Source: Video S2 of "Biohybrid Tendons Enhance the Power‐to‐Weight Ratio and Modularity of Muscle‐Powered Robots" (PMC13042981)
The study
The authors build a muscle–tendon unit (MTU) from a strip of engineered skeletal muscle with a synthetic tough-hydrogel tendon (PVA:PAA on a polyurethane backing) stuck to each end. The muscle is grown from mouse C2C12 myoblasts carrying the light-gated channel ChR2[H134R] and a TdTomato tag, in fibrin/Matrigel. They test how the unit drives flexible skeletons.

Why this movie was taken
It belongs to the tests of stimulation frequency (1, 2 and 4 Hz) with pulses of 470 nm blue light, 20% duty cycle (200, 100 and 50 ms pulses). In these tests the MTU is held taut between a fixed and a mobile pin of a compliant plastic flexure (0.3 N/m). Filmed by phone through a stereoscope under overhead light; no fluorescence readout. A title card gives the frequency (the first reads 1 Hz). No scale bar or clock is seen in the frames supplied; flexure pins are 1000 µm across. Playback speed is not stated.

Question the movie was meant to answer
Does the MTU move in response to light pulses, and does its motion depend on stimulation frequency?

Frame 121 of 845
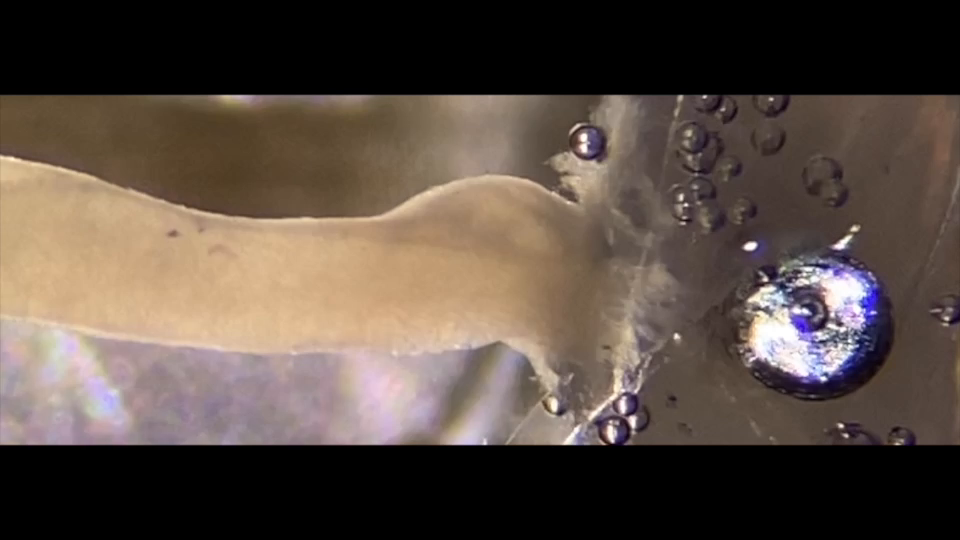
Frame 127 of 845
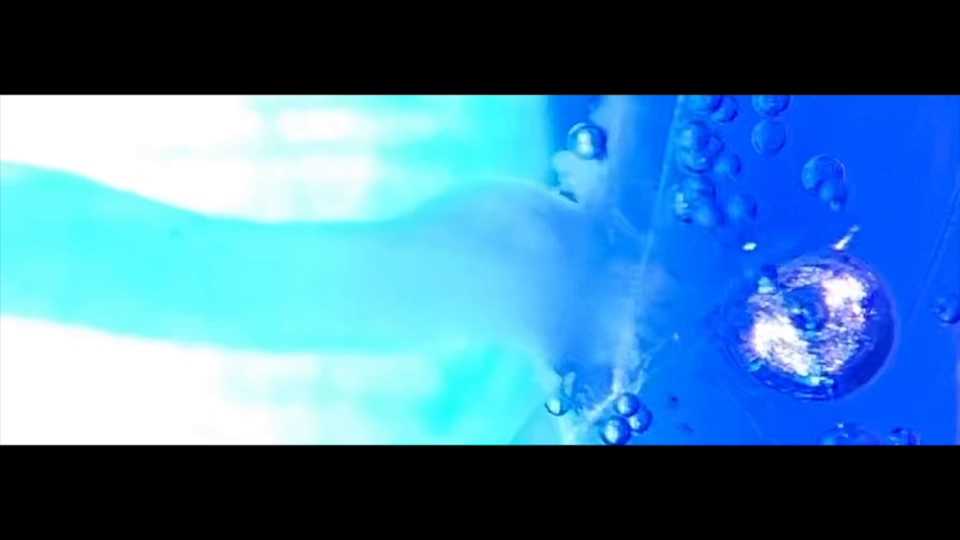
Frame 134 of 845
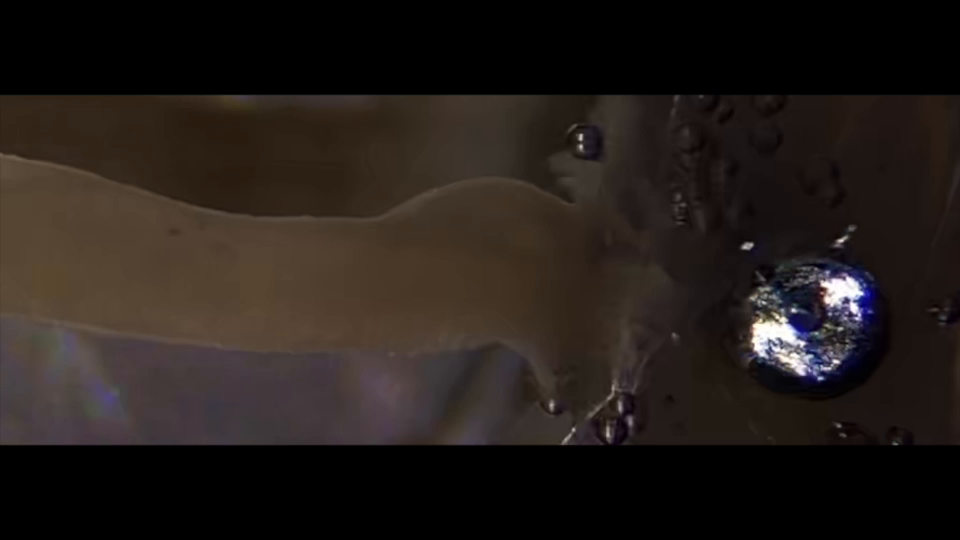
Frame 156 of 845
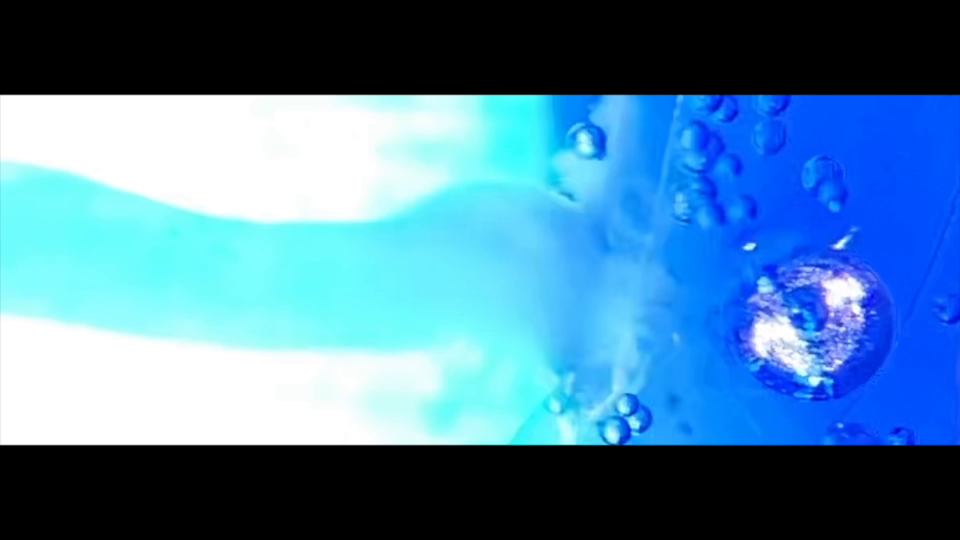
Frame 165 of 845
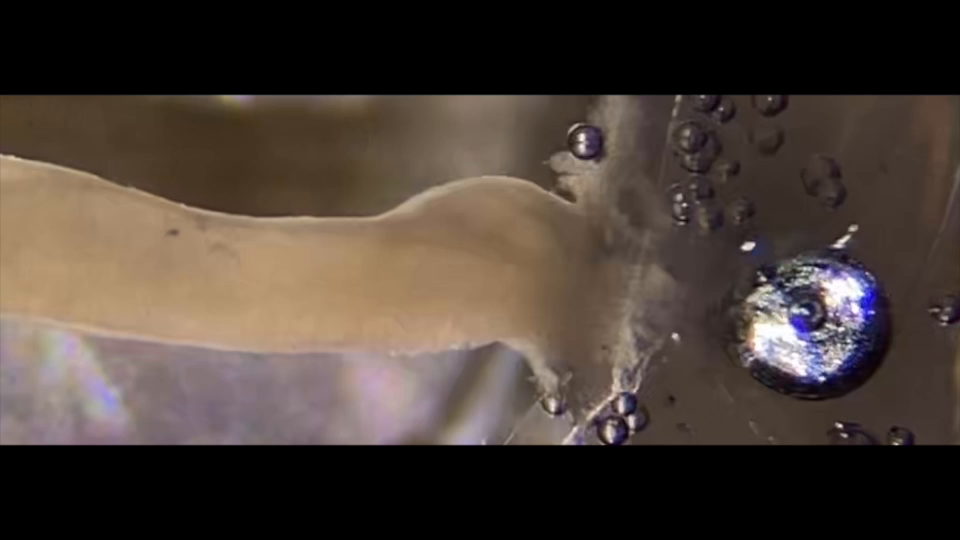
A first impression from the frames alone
The out-of-view half of the muscle may be stretched while the visible half contracts. Seen: in each twitch examined, the pin and tendon junction move about 30 µm toward the muscle, while the midspan speck moves a few to about 10 µm the other way, toward the visible tendon. Inference: if the far pin is fixed, the tissue between the speck and that pin must lengthen slightly, or the strip must swing or straighten enough to mimic this. A muscle shortening uniformly from a fixed far end would carry the speck away from the visible tendon. The visible half may therefore be stronger or better lit and be pulling out a weaker half, so pin travel would understate local shortening. The notes report the speck's motion but do not draw this consequence.

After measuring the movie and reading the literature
Engineered muscle may twitch mainly near one tendon
In one lab-grown muscle strip most visible shortening lay between mid-strip and the moving tendon while the rest swung sideways; the middle drifted only a few micrometres toward that tendon, which does not show that the other half was stretched.

Limits first. The decisive tests, moving the light spot, marking the strip and viewing it from the side, cannot be run on these videos. Tissue can be tracked only in the decaying frames after each flash.

The first reader saw the pin and tendon move about 30 µm toward the muscle while a midspan speck moved the other way, and inferred that the unseen half is pulled out by a stronger or better-lit visible half.

The pin motion is real: about 30 µm at 1 Hz and 27 µm at 2 Hz. The speck's reversal is not steady: usable averages run from about -6 to +5 µm, changing sign with frame and marker. Edge tissue beside it drifts 4-7 µm toward the visible tendon, though sloping edges weaken this. Its plainest motion is sideways.

Video S1, taut, shows a specimen with the same bump, specks and bubbles and both pins in view. The fixed pin is still. Over the far tendon lap the muscle moves 0.3-0.5 px toward the mobile pin, and the midsection moves by a similar amount, with no resolved stretch in the first white frames. Two frames later a rise of 0.2-0.4 px appears along the midsection, so a small stretch is not excluded. Between x=540 and x=600 displacement flips to -1.15 px, close to the tendon's.

In S2 at 2 Hz about two thirds of the displacement drop lies at x=260-380, overlapping only partly with the S1 zone after a rough registration. At 1 Hz the lower edge broadly agrees, but top-edge windows do not. In S3, over three twitches, two bubbles nearer mid-strip hardly move while one near the junction moves with it; yet one edge window at x=60 moves +2.2 px. S5 is ambiguous and S4 was not tracked. Concentrated shortening is therefore supported in one specimen and partly in a second; its cause is untested.

The midsection rises about 20 µm while the bump falls, so bending can supply a few µm of lengthwise drift. By the paper's stiffnesses, a twitch would stretch a passive half only about 0.2 µm; this is inference. Give at the lap is possible. Lighting is an unlikely cause: the blue field is flat, then falls toward the visible tendon, though near saturation.

The paper tracks only the pin or gripper arm and models one uniform spring; Figures 2, 3 and 5 show no along-strip strain. Half-lit microtissues are known to stretch their unlit half. What remains is uneven contraction plus bending, of modest interest.

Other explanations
A. Far half truly stretched (first reader). For: mid-strip drift with a still fixed pin; a possible 0.2-0.4 px lengthening over x=390-510 late in relaxation; S3 edge at x=60 +2.2 px. Against: no resolved stretch from x=360 to 510 in the first white frames; the force budget allows about 0.2 µm; S3 bubbles do not drift. 15%.
B. Give at the far muscle-tendon lap. For: displacement rises from 0 beside the lap to about +0.3-0.5 px over it. Against: tendon stiffness 500 N/m. The paper's clamp test concerns the tendon-skeleton interface, so it does not test this. 20%.
C. Visible half better lit. Against: the blue field is flat at x=340-600 in S1 and falls toward the visible tendon (G 245 at x=580, 231 at 640, 215 at 700). Near-saturated reflected light is only a weak dose test; the decisive test, moving the spot, cannot be run. 10% as the cause.
D. Tracking or video-compression artefact. For: low texture, dark frames, top/bottom disagreement in S2. Against: the drop appears at two magnifications and rest controls are near 0.1 px. About 50% for the speck's own lengthwise motion; 25% for the localised drop.
A, B, D and bending can coexist, so these need not sum to one.

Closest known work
Nearest opened: PMC9911700 (passages), light-driven fibroblast microtissues between cantilevers. Same: lighting one half compresses it (-3.0%) and stretches the unlit half (+1.0%), mapped by image velocimetry. Differs: fibroblast RhoA contraction over tens of seconds, deliberately half-lit. What is left as new: uneven twitch shortening in a skeletal muscle-tendon unit under broad light, in one or two specimens.
Not opened (search openings only): PMC7235410 and PMC4879144, non-uniform sarcomere lengths in intact muscle; PMC9417571, light-controlled biohybrid walkers.

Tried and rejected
First template tracking of the speck: several-px outliers in blue and dark frames. Combined run returned nothing, split into checks. SIFT unavailable; template registration gave scale 1.88 with large residuals on three of seven landmarks, so S1 and S2 are not proven the same recording. Dense S2 tracking crashed, rerun. S5 along-strip values (+0.46 at y=150, -1.95 beside a glint, -1.40 at y=330, +0.22 at y=390) give no clear pattern and do not confirm the claim. Last search found nothing closer.

